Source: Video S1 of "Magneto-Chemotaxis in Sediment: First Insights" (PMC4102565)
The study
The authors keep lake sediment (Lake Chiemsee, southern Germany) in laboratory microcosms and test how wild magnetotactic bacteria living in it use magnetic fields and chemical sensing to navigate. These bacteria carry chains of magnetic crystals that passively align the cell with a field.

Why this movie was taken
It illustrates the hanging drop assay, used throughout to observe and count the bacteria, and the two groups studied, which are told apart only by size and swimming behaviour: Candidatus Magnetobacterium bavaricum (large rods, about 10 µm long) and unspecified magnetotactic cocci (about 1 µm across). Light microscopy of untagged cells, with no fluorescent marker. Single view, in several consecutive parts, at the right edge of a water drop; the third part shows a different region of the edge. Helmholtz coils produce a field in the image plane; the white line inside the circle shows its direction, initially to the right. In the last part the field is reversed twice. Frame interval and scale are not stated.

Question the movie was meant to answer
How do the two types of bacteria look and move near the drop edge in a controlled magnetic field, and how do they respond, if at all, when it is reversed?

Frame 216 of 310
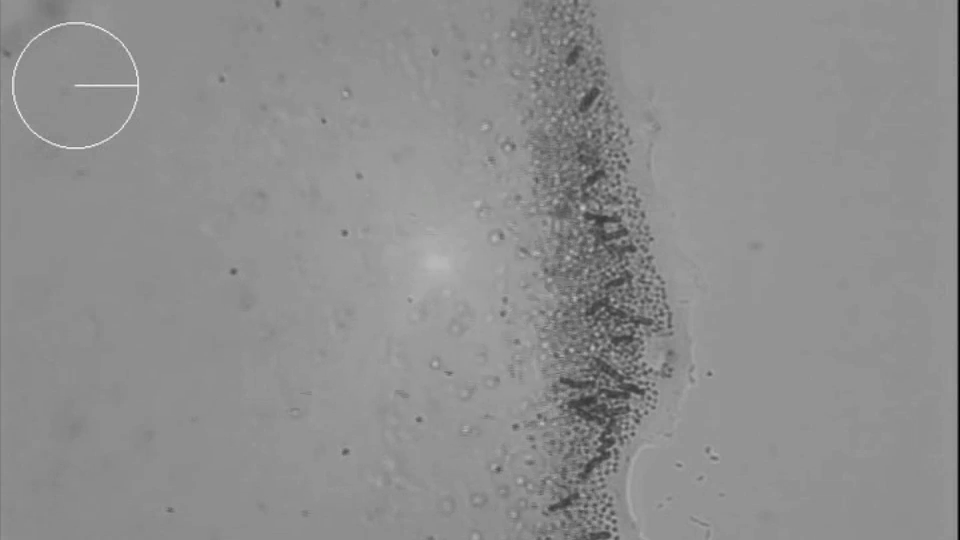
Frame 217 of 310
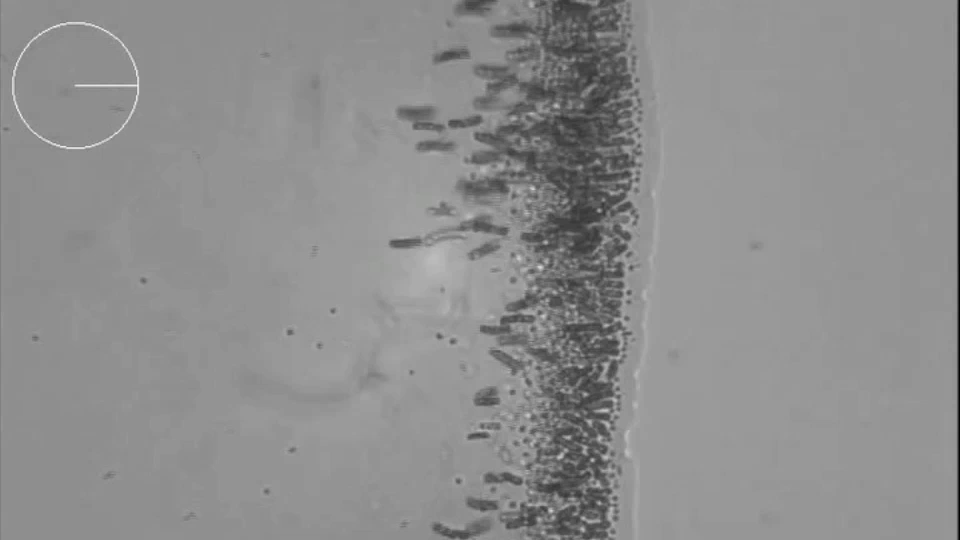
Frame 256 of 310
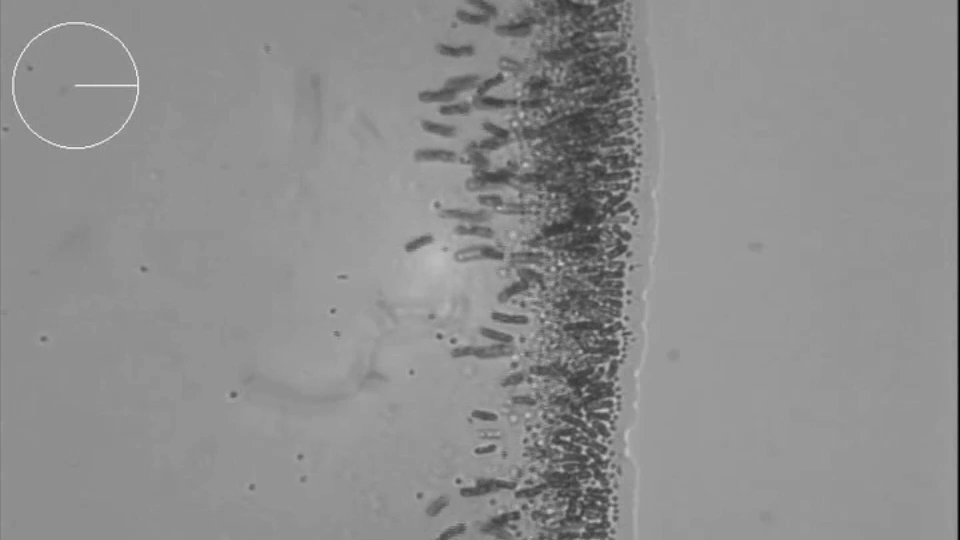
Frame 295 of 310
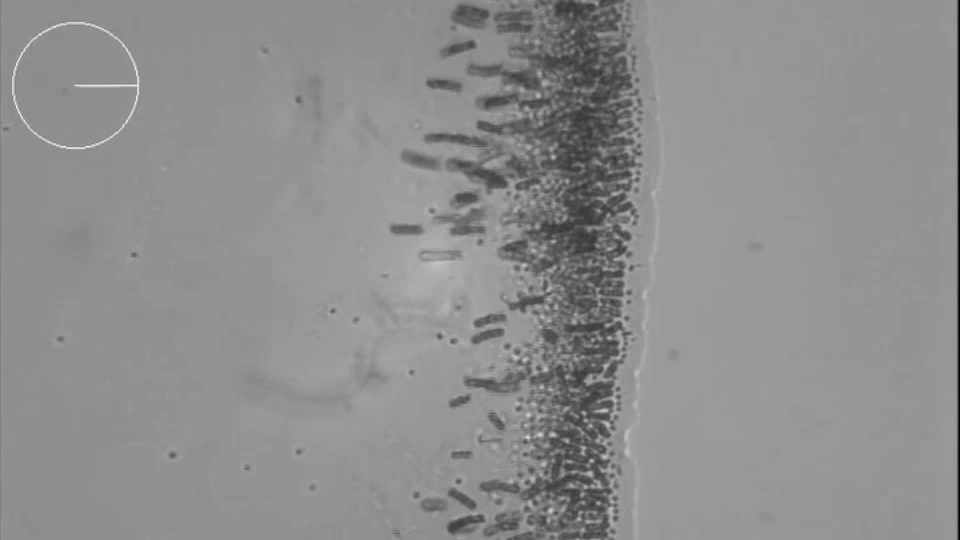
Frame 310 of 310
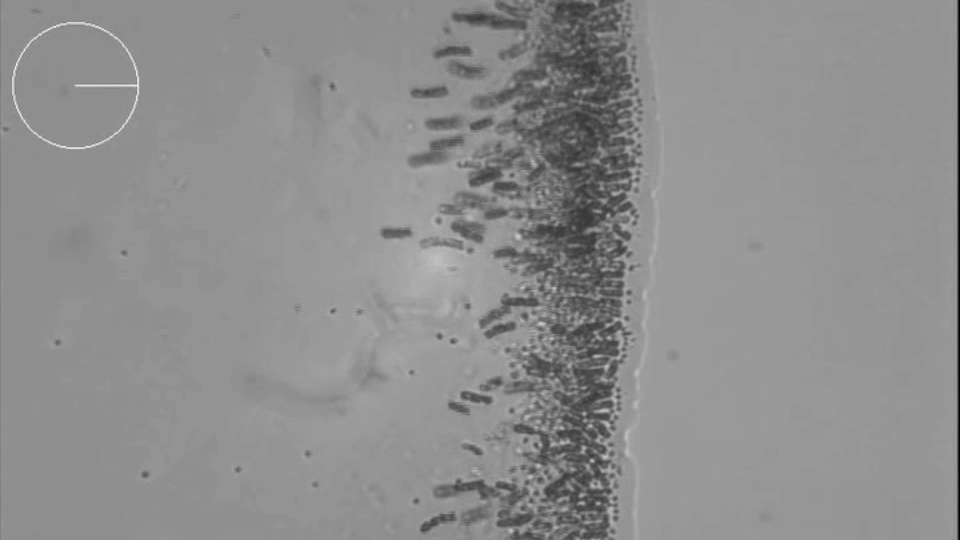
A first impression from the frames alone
Small swimmer goes about six rod lengths out and back on one line and turns in open water. Seen: a body about a quarter of a rod's length leaves the fringe, travels into the drop near the field axis, stops, and returns along almost the same line at similar speed while the field indicator stays fixed. Established: a magnetosome chain fixes a cell's axis but not its sense of travel, and ping-pong motion of magnetotactic cocci at drop edges is described as a touch response. Inference: a turn with nothing visible to touch points to a timed motor switch, a chemical threshold, or a delayed reset after contact. It may be the clearest sign here of a sense of travel that the field does not dictate.

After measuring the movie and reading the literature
Small rod backs out and returns without turning
One small rod-shaped swimmer moves away from the drop edge along the magnetic field line, stops beside a faint out-of-focus object, and goes back the same way without turning its body around, much like the known "ping-pong" or reversing motion of magnetic bacteria.

The swimmer is real, and it is one cell. In the rod-rich part of the movie a small elongated body, about a third of a rod long, runs out into open water, stops, and goes back. I followed it through all 94 frames. It covers 209 px, about 6.6 rod lengths, at about 4 px per frame out and mostly 4 to 5 back, on lines 2-3 px apart. None of 9 particles makes the trip and the band does not shift. Two corrections: the cell is already out when this part begins, and the record ends before it is home.

What is seen at the turn is a reversal and not a U-turn. In 14 of 14 frames around the stop the body stays within 12 degrees of the field without shortening. The motor switch is inferred. So is the cell being magnetic, because no field reversal falls in the event.

The claim that there is nothing to touch is unsafe. After background subtraction a faint, out-of-focus body sits about 6 px from the turning point for some 40 frames, shifts as the swimmer arrives and is gone soon after. Chance closeness is 0.3% on one measure and 4.3% on a plainer one, chosen after the event. Depth is unknown, so contact is possible but not shown.

Against contact as a general cause, one similar slender body in Video S2 makes 3 complete out-and-back trips near the fringe, turning about 47, 24 and 36 px out, with no hidden body standing out at 3 of 3 turns. Its identity across inner turns is inferred. Video S3 gave no fair test.

The source does not mention this swimmer. It says magnetotactic spirilla and vibrios were sometimes present and that axial magnetotaxis appears as random reversals in hanging drops. It reports backward loops in cocci and touch reversals in large rods. Figures 1 and 2 and Text S1 show no tracks. A review describes almost the same event: a ~4 um magnetotactic bacillus going to the edge, toward the centre, and back. Multicellular forms do a jump and return explained by magneto-aerotaxis.

I conclude that this is ordinary axial or ping-pong swimming by a small magnetotactic rod, about 80% likely, from one cell here and one similar body in S2. That the field sets the axis but not the sense of travel is long known. Timer, chemical threshold, delayed reset and contact cannot be separated with one event.

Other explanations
Two different bodies: excluded by the frame-by-frame track. 
Flow or drift: under 1%; 0 of 9 particles made the trip. 
U-turn: under 5%; no rotation or shortening in 14 of 14 turn frames; a turn faster than one frame is possible. 
Touch on a hidden object: open, about 40%. For: a faint body at the turn, which shifts and vanishes. Against: depth unknown, 4.3% chance level on the plainer measure, possible stale image from compression, and no such body at 3 of 3 S2 turns. 
Fixed place or fixed timer: not testable from one event; the 3 S2 turns lie about 47, 24 and 36 px out, which speaks against one fixed place there. 
A coccus doing backward loops: about 10%; the body is elongated, slow and straight-running. 
A non-magnetic run-reverse rod that lies along the field by chance: about 10%; not excluded without a field reversal.

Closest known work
PMC7175107 (opened, relevant passages; figure image not seen): Fig. 3A caption describes a ~4 um magnetotactic bacillus that swims north to the drop edge, south toward the centre, then north again. The text says ping-pong stops at variable distances, that bounce also follows contact with particles, and that axial cells reverse without turning around. Same: small rod, drop edge, out and back, stop in open water. Differs: marine cell; here freshwater, with a faint body at the turn. Left as new: only that one coincidence. 
PMC11480751 (opened, passages): jump, turnaround and return along the field in multicellular forms, explained by magneto-aerotaxis. Differs: colonies. 
PMC4102565 (source, opened): touch-triggered reversals in large M. bavaricum. Differs: cell type. 
PMC12045620 and PMC13154873: search hits, not opened.

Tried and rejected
Other open-water returns in Video S1: none from automatic linking; parts one and two hold many defocused cells and part one pans. An apparent second return in part two is probably different bodies at different heights. A slow small S2 swimmer turning near x=65 does so next to sediment. The slowing at frames 249-252 has no clear body beside it. Hidden bodies at the S2 turns: none stood out, 3 of 3. S3: panning left too little steady in-field footage for a fair count.

